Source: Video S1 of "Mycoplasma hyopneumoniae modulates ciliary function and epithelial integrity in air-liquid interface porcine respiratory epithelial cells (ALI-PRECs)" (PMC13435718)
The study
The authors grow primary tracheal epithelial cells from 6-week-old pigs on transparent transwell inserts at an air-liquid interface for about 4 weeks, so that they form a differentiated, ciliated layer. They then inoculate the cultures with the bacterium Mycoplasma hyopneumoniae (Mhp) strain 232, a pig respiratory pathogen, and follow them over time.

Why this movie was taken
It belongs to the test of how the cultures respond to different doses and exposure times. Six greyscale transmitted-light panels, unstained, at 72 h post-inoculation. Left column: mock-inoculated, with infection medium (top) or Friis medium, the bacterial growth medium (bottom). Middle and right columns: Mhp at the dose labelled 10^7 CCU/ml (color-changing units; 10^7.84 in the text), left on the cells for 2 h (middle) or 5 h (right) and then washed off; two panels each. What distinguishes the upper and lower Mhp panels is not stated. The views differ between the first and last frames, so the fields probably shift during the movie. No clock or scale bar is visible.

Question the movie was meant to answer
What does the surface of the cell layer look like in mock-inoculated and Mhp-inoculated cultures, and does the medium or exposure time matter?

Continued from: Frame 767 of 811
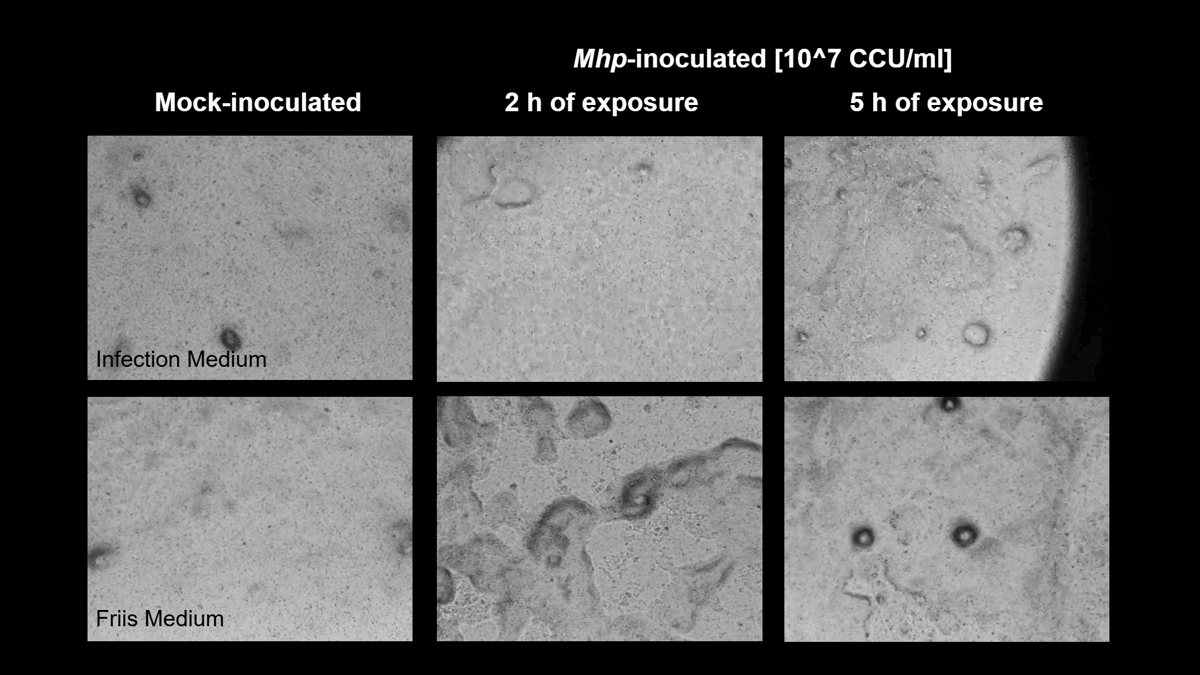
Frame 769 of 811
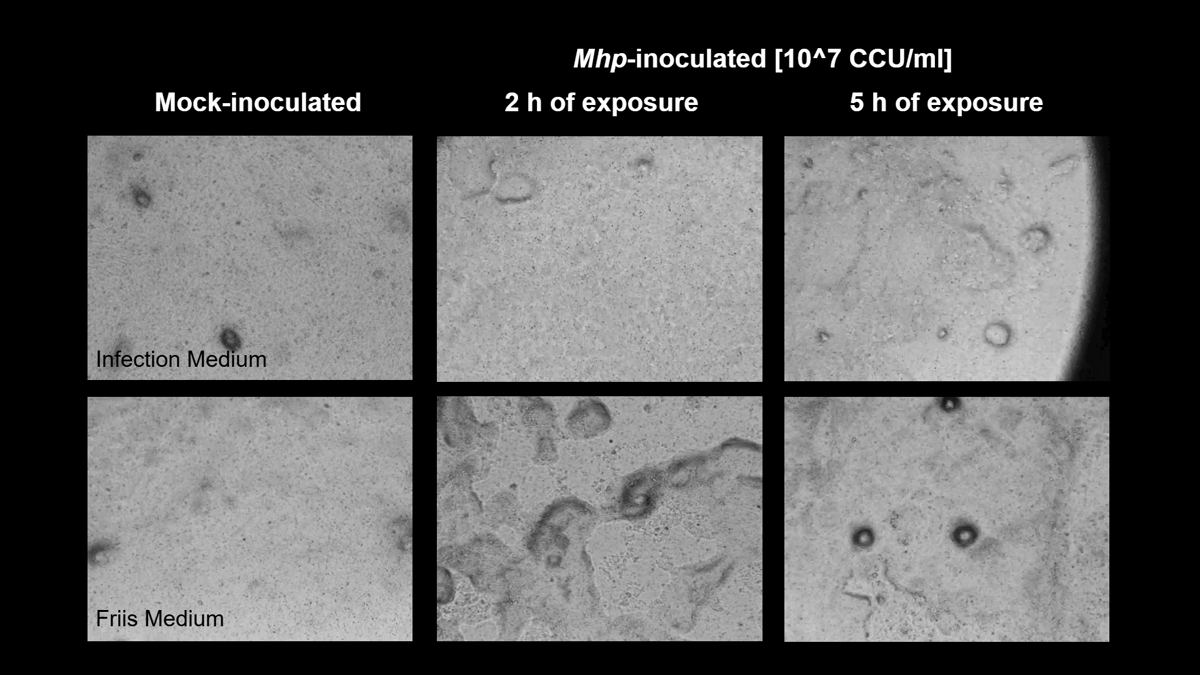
None of the epithelia visibly changes over these two frames; essentially only the milder 5 h field moves, sliding inward from its wall. The ring-shaped bodies, the curved ridge and the grainy tissue beside it shift together, so the layer's margin is neither retreating nor shedding cells here. The grain softens slightly as the field moves, which is blur rather than cell loss.

This margin is not simply ragged. The ridge curves around a lobe of grainy tissue and fades at its ends, so some cells probably still hold together well enough to lift or fold as a short lip. That narrows the contrast I drew with the 2 h sheets, although a mucus strand could look similar.

The two larger ring-shaped bodies may differ in kind: one has a mottled interior, as a cyst or curled clump of cells might, while the other is nearly clear, more like a droplet or hollow cyst. Neither is firm evidence of infection damage.

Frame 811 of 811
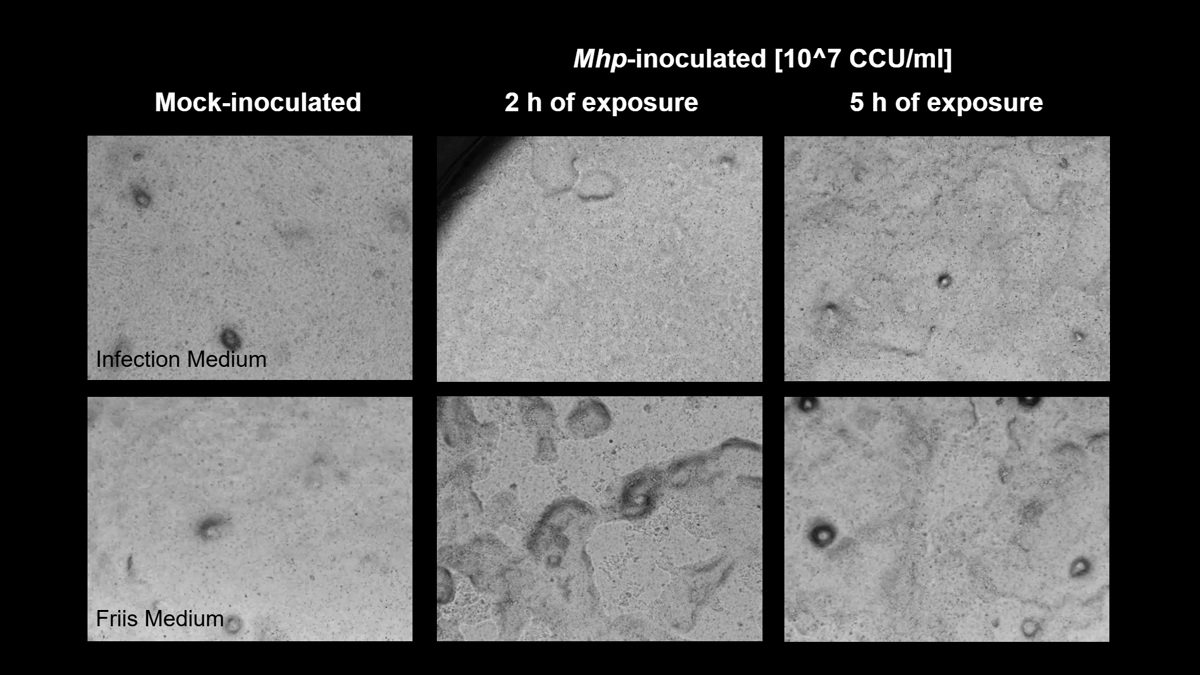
By its last frame, the movie shows epithelia already damaged by 72 h, not damage in progress. The milder 5 h field has come back to where it began: its mound, sphere and thin, angled crease superimpose on the first frame, with no piece of the layer displaced. Slow retraction over hours cannot be excluded, since the recording's length is unknown. The lobed outline I placed "farther inward" in the first 2 h layer proves to lie near another stretch of wall, beside a second faint outline, with even sheet around them. It therefore fits small rim-side lifts better than interior loss. The second 2 h layer keeps its coiled cord and islands unchanged.

The heavily affected 5 h field returns past a diffuse dark band to the short curled borders and coarse grains seen earlier, also unmoved, so its "fairly even interior" was a local stretch.

Both mock layers remain continuous apart from mounds, rings and minor rim irregularities. Mhp exposure, rather than either medium, best explains the extensive loss of sheet integrity, probably through failed adhesion. The variation between paired panels hides any clear 2 h versus 5 h difference, and ciliary function cannot be judged here.

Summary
In pig tracheal epithelium at an air-liquid interface, adhesion to the insert and cell-cell junctions keep the layer continuous. The movie surveys these layers at 72 h post-inoculation; with no clock, only frame numbers give timing, and the changes between frames come from moving fields, not living remodelling. Several places are seen twice, so features that return are not new damage.

Mock layers stay finely grained and continuous (frames 1-811), apart from mounds, rings, dark spheres and rough rim material in infection medium (frames 423-649). Mhp-exposed layers have lost integrity. The first 2 h layer has lobed, partly merged patches over roughly one half of its insert (frames 1-467), while the rest is even except for short free edges near the wall (frames 577, 679). The second has an interior defect (frame 1), a rim-parallel edge (frames 205, 403) and a coiled cord with islands (frame 767 onward). One 5 h layer has winding borders and closed outlines across much of its insert (frames 1-811); the other has a long fold, creases, grains and a ragged margin (frames 103, 403-701). Where the same tissue returns, its borders superimpose (frames 1 and 811 in one 5 h layer, 491 and 811 in the other). The damage therefore came before or changes too slowly to see, probably as adhesion failed.

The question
The movie answers partly. Mock surfaces are continuous in both media, so neither medium alone reproduces the damage in the areas sampled (frames 1, 499, 679, 811). All four Mhp panels show disrupted areas: free edges, probable gaps, folds or loosened cells (frames 1, 403, 679, 811). This is clear for tissue loss associated with inoculation, although minor rim irregularity also occurs in mock culture (frames 467, 529).

Exposure time is unresolved. Paired panels differ as much as the 2 h and 5 h groups do, what separates them is unstated, and sampling is uneven. Donor may matter: in the study's time-course movie (Video S3), the 72 h Mhp layer from one of three pigs looks nearly continuous, while the other two have gaps or rounded cells. Bare membrane is inferred; rounded cells and detachment that exposes the insert are documented in this culture type after viral infection [PMC8694173]. Paler strips near the wall are weak evidence, since mock layers pale there too. Bacteria, cilia and the onset of damage cannot be judged here.

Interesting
1. The second 2 h layer appears to roll up as a joined sheet (frames 205, 403, 767, 811). Attachment to the support may fail before cell-cell junctions do, letting actomyosin tension coil the edge. Matrix breakdown by host plasmin, which M. hyopneumoniae can gather through Mhp390 [PMC12182672], is one possible cause. Confidence is moderate; washing could also have torn weakened tissue. Test: time-lapse from inoculation, staining for integrin β4, E-cadherin and ZO-1, plasmin inhibition, and blebbistatin.

2. Ground between its islands is pebbled (frame 767), so basal cells may have survived there and could repair the layer. Rod-like outlines near the milder 5 h layer's rim (frames 121, 487) are long for epithelial cells and may be spindle-shaped cells, wrinkles or mucus. Confidence is low. Test: keratin 5, p63, vimentin, nuclear and viability stains, then follow for several days.

3. Damage is patchy, and one 5 h layer's margin looks more ragged than rolled (frame 699). Bacterial load, local adhesion or donor may vary. Confidence is low to moderate. Test: whole-insert imaging across replicates and donors, mapping Mhp and cilia against gaps, with killed bacteria as a control.

